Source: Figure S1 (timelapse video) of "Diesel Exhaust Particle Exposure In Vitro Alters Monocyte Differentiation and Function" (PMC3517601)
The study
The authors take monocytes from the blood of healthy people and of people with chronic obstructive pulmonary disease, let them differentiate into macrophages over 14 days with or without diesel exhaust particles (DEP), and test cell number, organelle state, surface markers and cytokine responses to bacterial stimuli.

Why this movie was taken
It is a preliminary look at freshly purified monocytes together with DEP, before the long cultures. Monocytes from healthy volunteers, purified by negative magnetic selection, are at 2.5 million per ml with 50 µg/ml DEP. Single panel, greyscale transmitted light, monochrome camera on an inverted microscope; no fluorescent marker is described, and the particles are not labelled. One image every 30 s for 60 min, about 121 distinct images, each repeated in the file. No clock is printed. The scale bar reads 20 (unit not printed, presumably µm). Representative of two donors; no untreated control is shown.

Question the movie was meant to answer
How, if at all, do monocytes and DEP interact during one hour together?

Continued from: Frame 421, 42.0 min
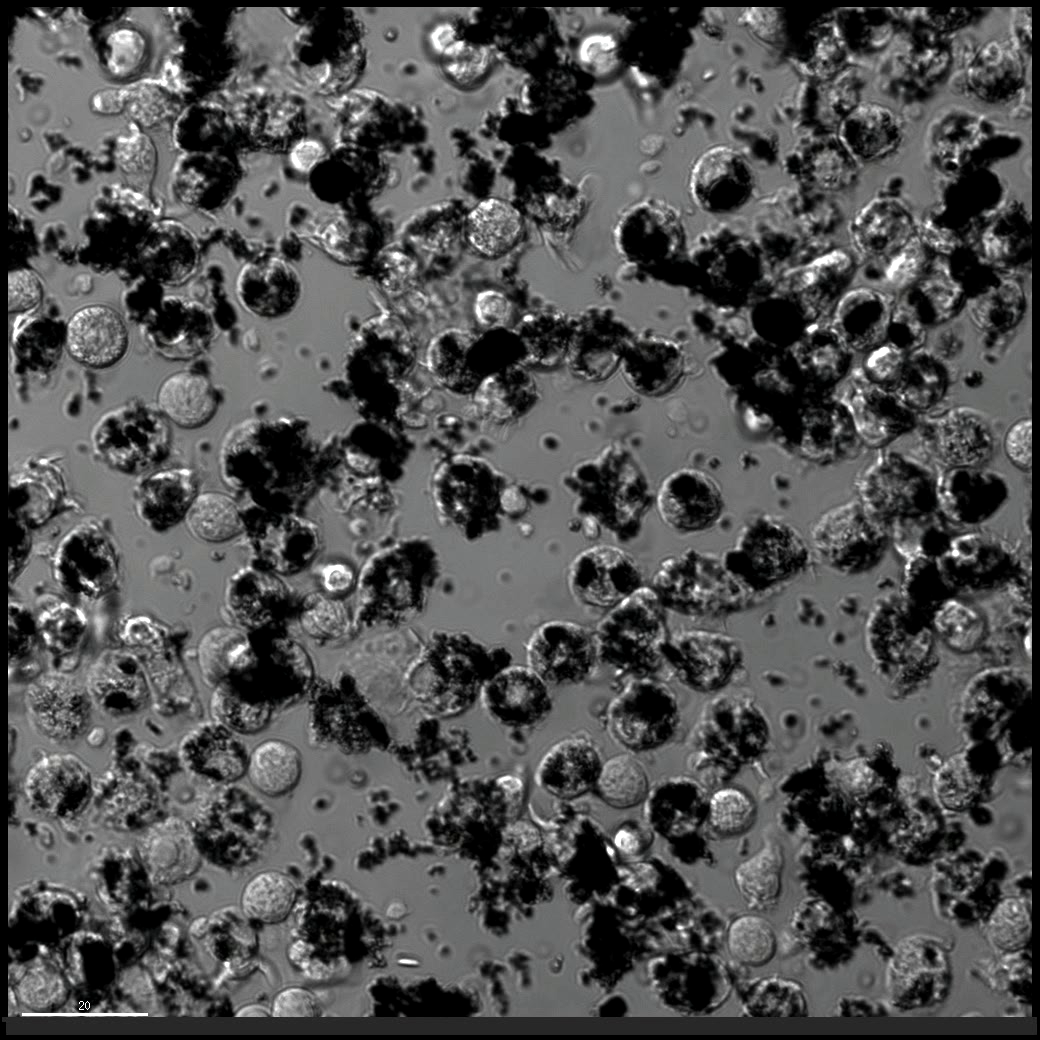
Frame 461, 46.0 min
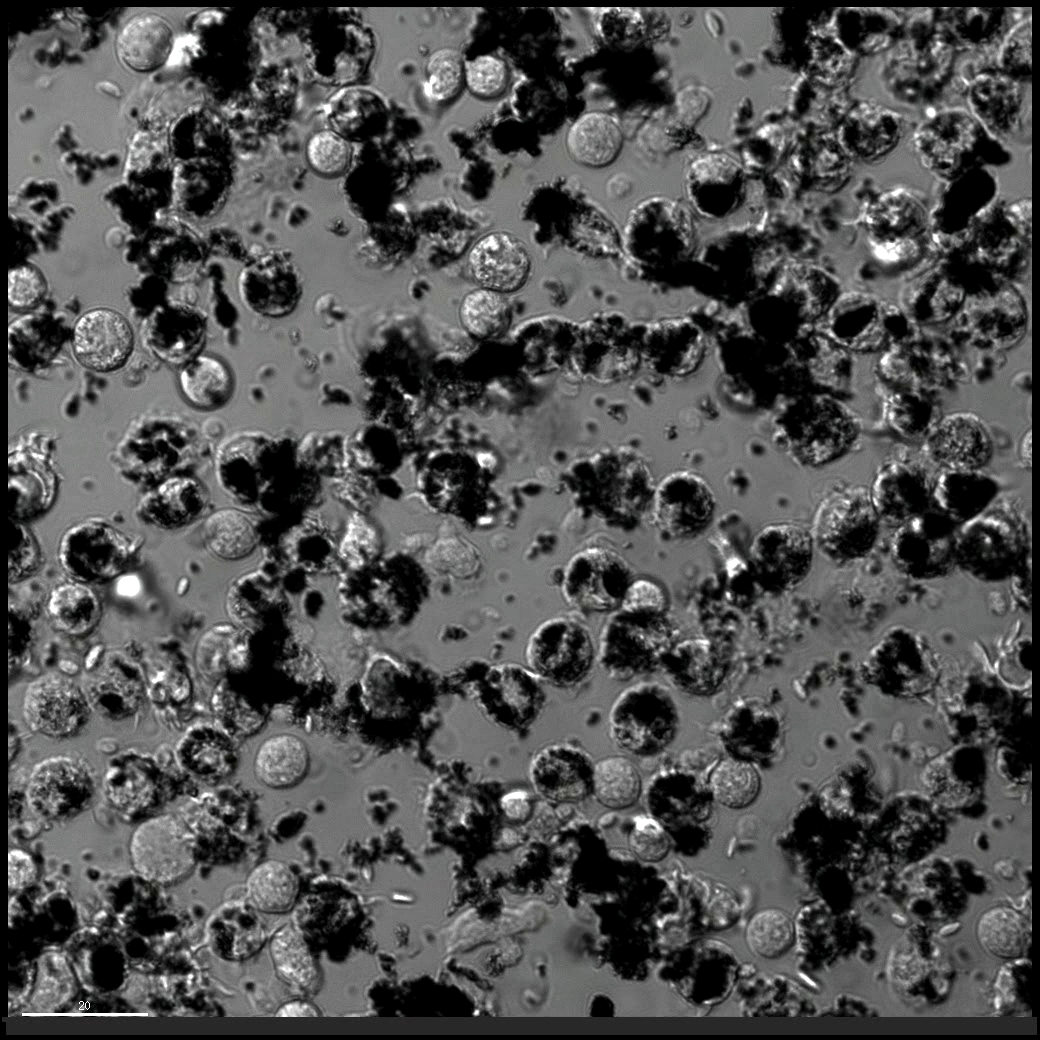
The loaded monocytes are joining into larger, possibly layered aggregates, so the regrouping half of the cycle now dominates around the centre. Above left of centre, a column of cells and soot holds its place until about 45.3 min, then swings against the neighbouring clump in under a minute and blurs while nearby cells stay sharp. It probably lifted or tipped out of the focal plane, as if bound soot carried actomyosin tension until a weak attachment gave way. Just below the centre, a round loaded cell has become angular, with a strand of soot linking it to another mass, which fits pulling between them.

Not every load stays compact. Right of centre, a soot-bearing cell that had bridged a gap loses its distinct rim after about 43 min, and its grains lie loosely scattered, so it either spread very flat or let some soot go.

Nearly clean cells still diverge. One sphere travels about 13 µm away from a clump near the top without visibly taking soot. Another, at the left, shifts about 4 µm to touch a loaded cell and shows a dark patch from 45 min, but a bright, refractile patch appears beside it, so shading or an overlying grain is likelier than uptake.

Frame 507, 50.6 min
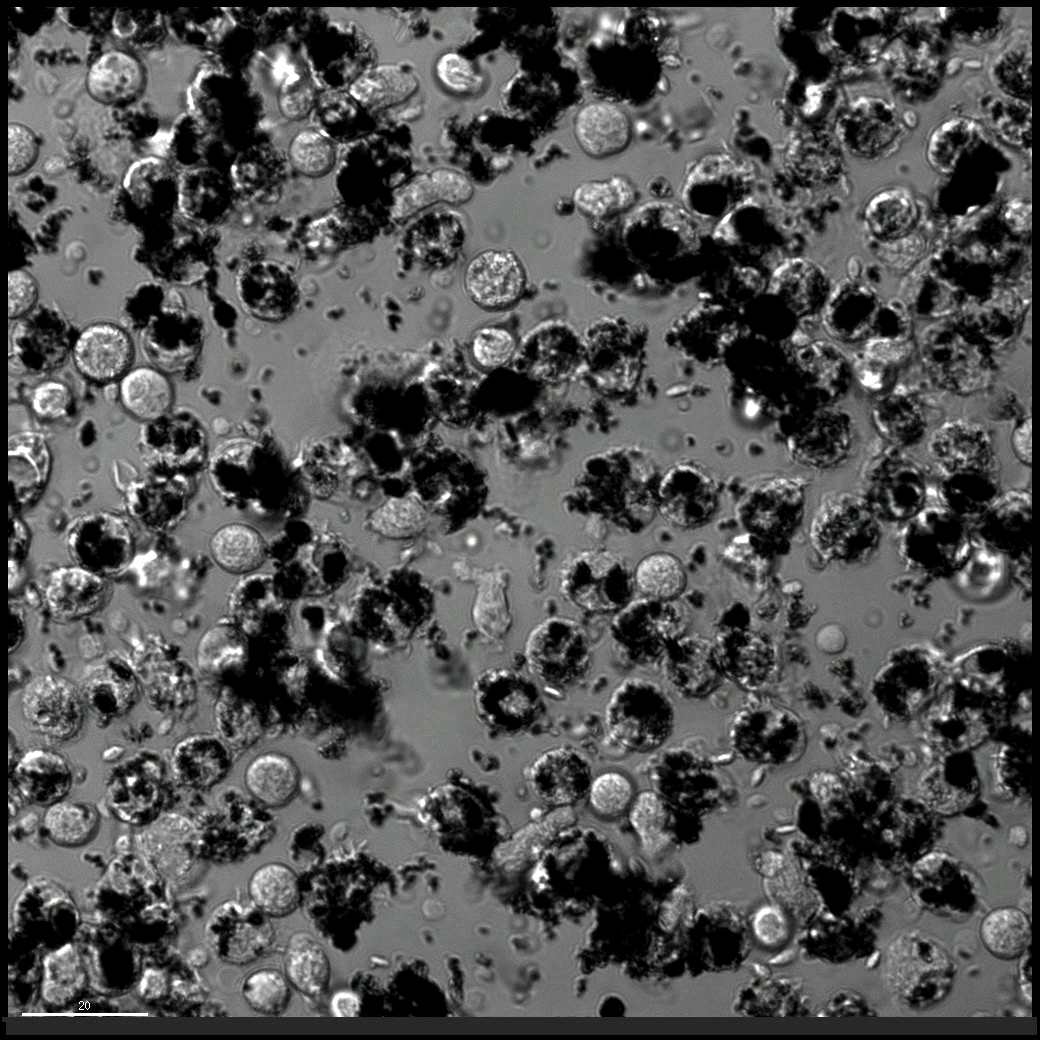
The loaded monocytes pull apart and regroup at once, keeping their soot as their links to neighbours give way. Just below the centre, the taut strand is gone by about 47.5 min: one cell rounds up with a ring of soot around a paler middle, while the mass at the other end later swings into a neighbouring clump and blurs. Tension released when the link broke could explain both. Above the centre, a soot-fronted cell moves about 8 µm into a larger mass, while the chain of loaded cells opens a gap late on.

A pale, lobed cell crawls roughly 15–20 µm in about two minutes to a soot-laden clump, yet shows no obvious load. Such speed suggests amoeboid movement with weak adhesion; a contaminating leukocyte is possible.

The left-hand sphere with the dark patch looks bright-edged and defocused at 48–49.7 min, then smooth and clean again at 50.6 min, back close to where it started. Its brief contact with a loaded neighbour therefore left no visible soot behind.

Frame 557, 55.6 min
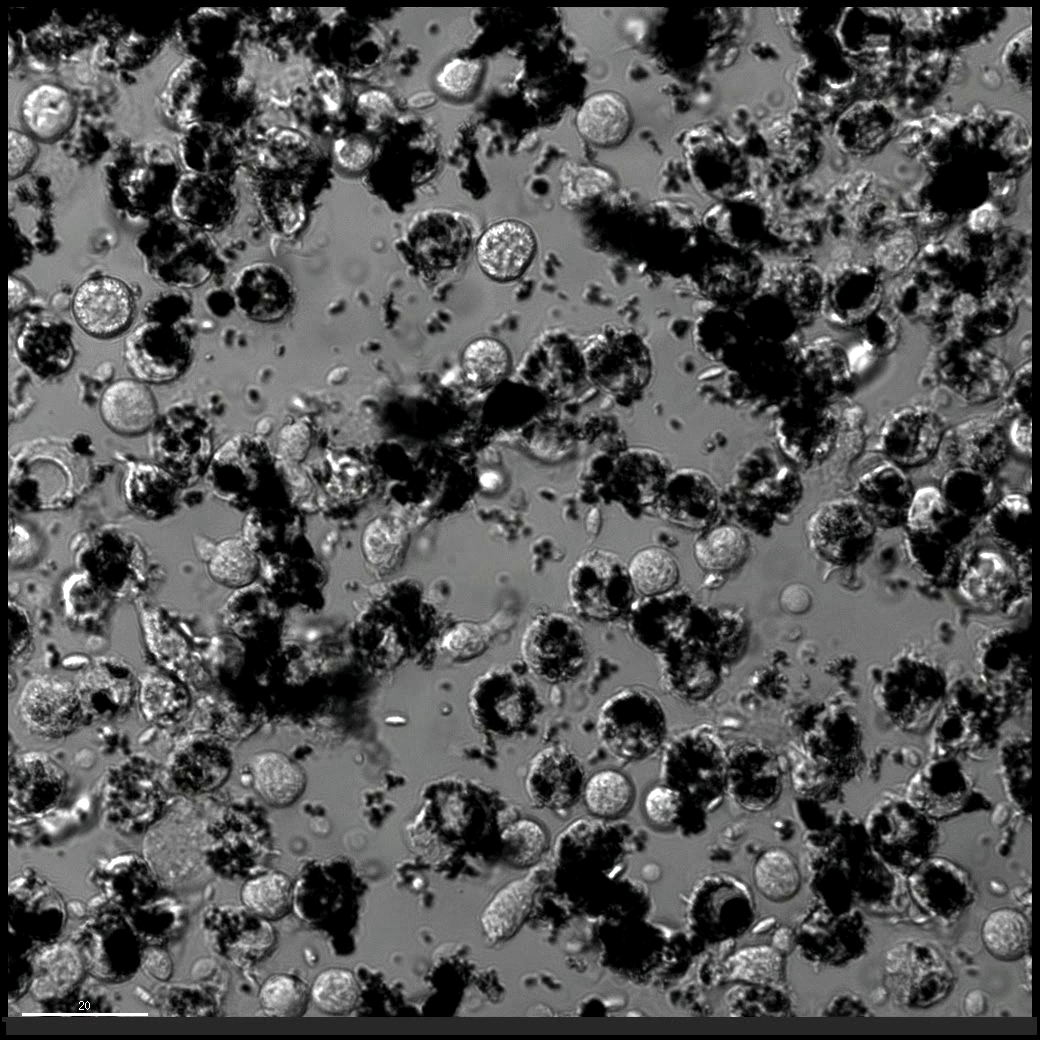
The fastest crawler now visible is a cell that takes up no obvious soot, which separates motility from particle binding more clearly than before. From beside a clump above left of centre, a pale cell travels nearly 50 µm in five minutes, crossing loose grains and wedging between loaded cells. It narrows to a waist with a small bulb trailing behind, like a uropod, so actin flow at the front and myosin squeezing at the rear probably drive it with weak adhesion. About 10 µm/min is quick for a monocyte on a flat surface, strengthening the case for a contaminating lymphocyte or neutrophil, though shape alone cannot settle this.

The loaded cell it passes stretches out a tail, spreads, then rounds up by 53.9 min with its soot inside the rim, so a firmly held load still permits remodelling. Below the centre, a ring of soot stays around its pale middle. Many free grains persist, so collection remains incomplete.

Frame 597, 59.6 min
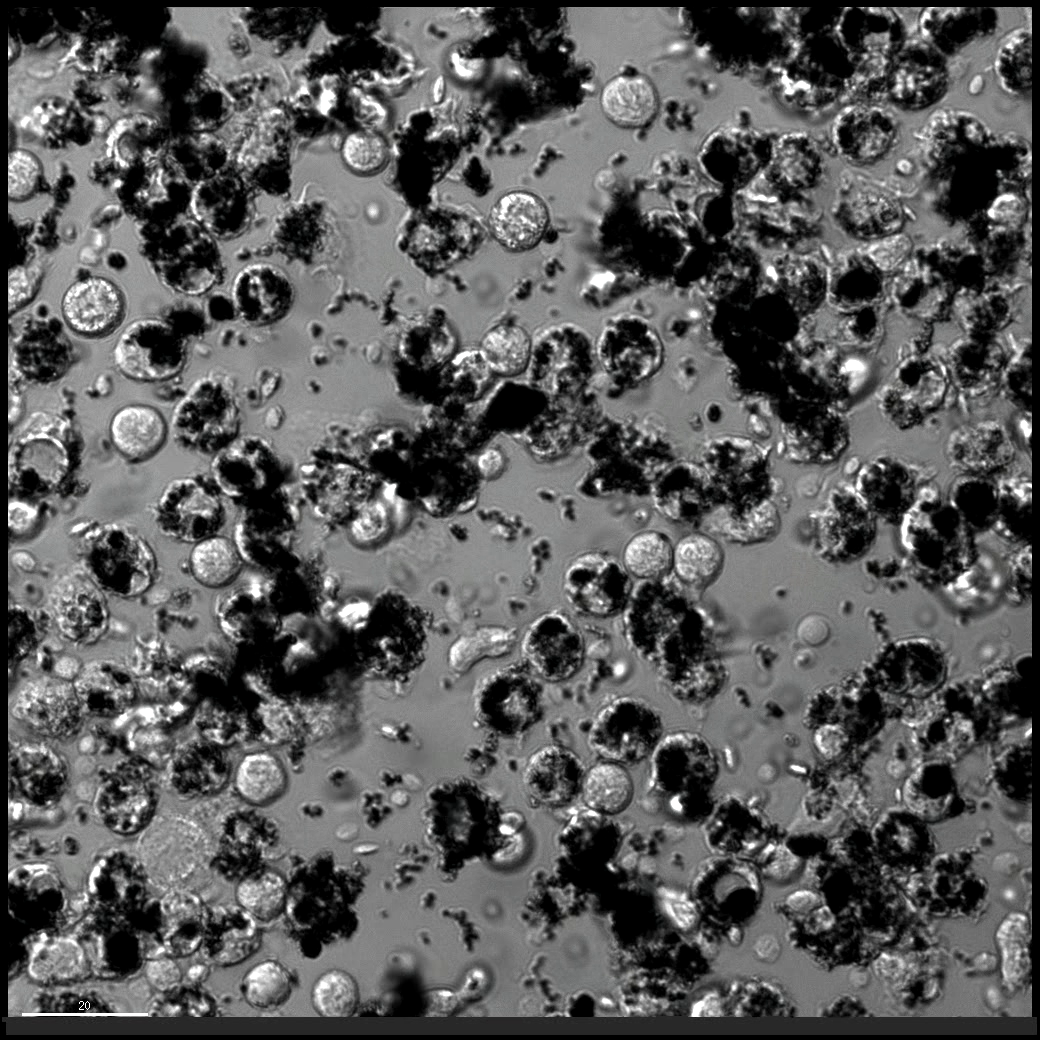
The loaded monocytes end the hour still able to crawl, adhere and drag their soot, so a heavy load has not immobilized them. At the upper left, one pushes out of a cell-soot mass in steps: a pointed tip at the start of this interval becomes spiky, nearly grain-free extensions by 56.5 min and a broader thin sheet by about 58.2 min. By 59.6 min its grain-laden body has followed, leaving the neighbours behind. That order fits actin polymerization building an adherent lamellipodium, then actomyosin hauling the body and its bound or swallowed soot forward.

Below it, two touching loaded cells draw apart and round up, each keeping soot inside its rim, which again favours internalization without proving it. Left of centre, a blurred clump gives way to a sharp loaded cell, supporting the idea that aggregates are layered.

Several smooth spheres stay clean and many grains remain free. Within an hour, then, monocytes bind, gather and probably engulf DEP, but unevenly; without untreated cells, I cannot say whether soot provoked their motility.

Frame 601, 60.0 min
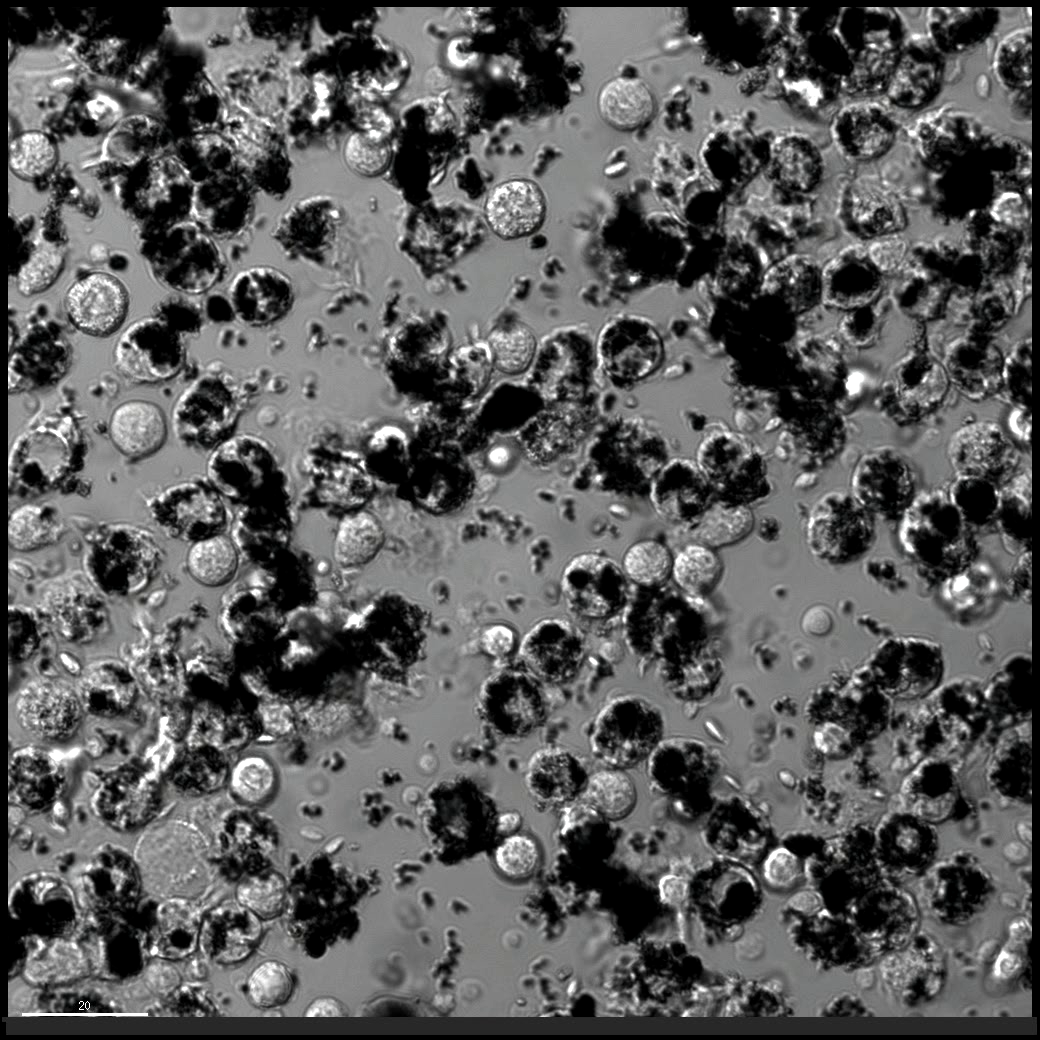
The loaded monocytes are still remodelling their cortex in the last half minute, with no sign of settling into a fixed state. At the upper left, the cell that had just crawled out of its aggregate now holds its soot in a wedge-shaped body with a sharper margin, while a thin, fibrous veil extends from one side. The veil could be a lamellipodium or membrane left attached as the body contracts; one interval cannot separate these. Farther down, a rounded loaded cell becomes angular with a pointed corner, and just right of centre a ragged cell-soot mass becomes more compact, consistent with actomyosin tension.

Nearly clean cells change just as fast. One beside a clump left of centre becomes a distinct oval a few micrometres away, and an elongated one near the centre is replaced by a small, bright sphere, probably the same cell rounded up, although focus may exaggerate this. Many grains remain free, so collection is unfinished and engulfment still unproven.

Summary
Monocytes find particles by crawling, hold them through surface receptors (probably scavenger receptors), and pull them in with actin and myosin. In other work on human macrophage-like cells, a scavenger-receptor blocker prevented binding of uncoated beads, while disrupting actin spared binding but blocked internalization [PMC2527561]. At 0 min most soot lay loose among cells that were either smooth spheres or already spread. By 7.6 min motile cells were gathering grains; one nearly clean cell appeared loaded within half a minute. Open, soot-free background grew from about 3% to 10% of the field by 22.5 min and 12% by 30 min, then levelled off, so most clearing happened in the first half hour. Between 15 and 22.6 min loaded cells drew the soot close and rounded up, many with dark masses inside a clear rim. Around 30–34 min a clump roughly a cell wide was hauled about 9 µm. From about 36 min loaded cells parted, mostly keeping their soot, and regrouped into larger, partly layered aggregates. Some smooth spheres could polarize, one clearly from 24.5 min, and one nearly clean cell crawled about 50 µm (44 µm net) between 50.6 and 55.6 min. At 60 min heavily loaded cells were still remodelling, some spheres remained clean, and free grains persisted.

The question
The movie answers the question partly. Monocytes clearly interact with DEP: many scattered grains at 0 min have become cell-associated by 22.6 min, and cells that separate at 36–38 min keep their soot, so the contact is firm. Engulfment is likely, because soot lies inside smooth rims, often rings a pale middle that is probably the nucleus, and one cell wrapped a thin rim around most of an 8 µm clump by 11–14 min. Projected transmitted light cannot exclude surface packing, however. Attraction toward soot is not established, since approaches could be chance encounters. Without untreated cells, soot-free controls or more donors, the movie cannot show whether DEP triggered the motility, and one hour says little about later toxicity.

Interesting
1. Loaded and clean cells coexist to the end, despite shared exposure. Clean cells could be contaminating lymphocytes, or monocytes differing in receptors or activation. The line is not absolute: one smooth sphere right of centre carried a single grain from 9 to at least 22 min. The difference is clear, its cause unknown. Live CD14, CD16 and CD3 labelling, with scavenger-receptor blockade, would test this.

2. Toward the lower left, a sphere with a visible internal disc stays near one place and gradually fades: by 34–44 min its edge contrast has fallen by about a third and its internal texture has smoothed, and late on it looks like a pale, enlarged disc, perhaps up to 13 µm across. It could be losing membrane integrity and swelling, or simply spreading very flat. My confidence that it is one cell is moderate, in the cause low. Propidium iodide or annexin V imaging, with and without DEP, would distinguish these.

3. Small bodies 3–4 µm long lie among the cells from the first minutes, appearing as bright thin rods or pale ovals, as tumbling discs would. They are probably platelets, which in other work bind and activate monocytes [PMC10225702], so they might promote aggregation here. My confidence is moderate for identity and low for effect. CD41 staining and platelet depletion would test both.

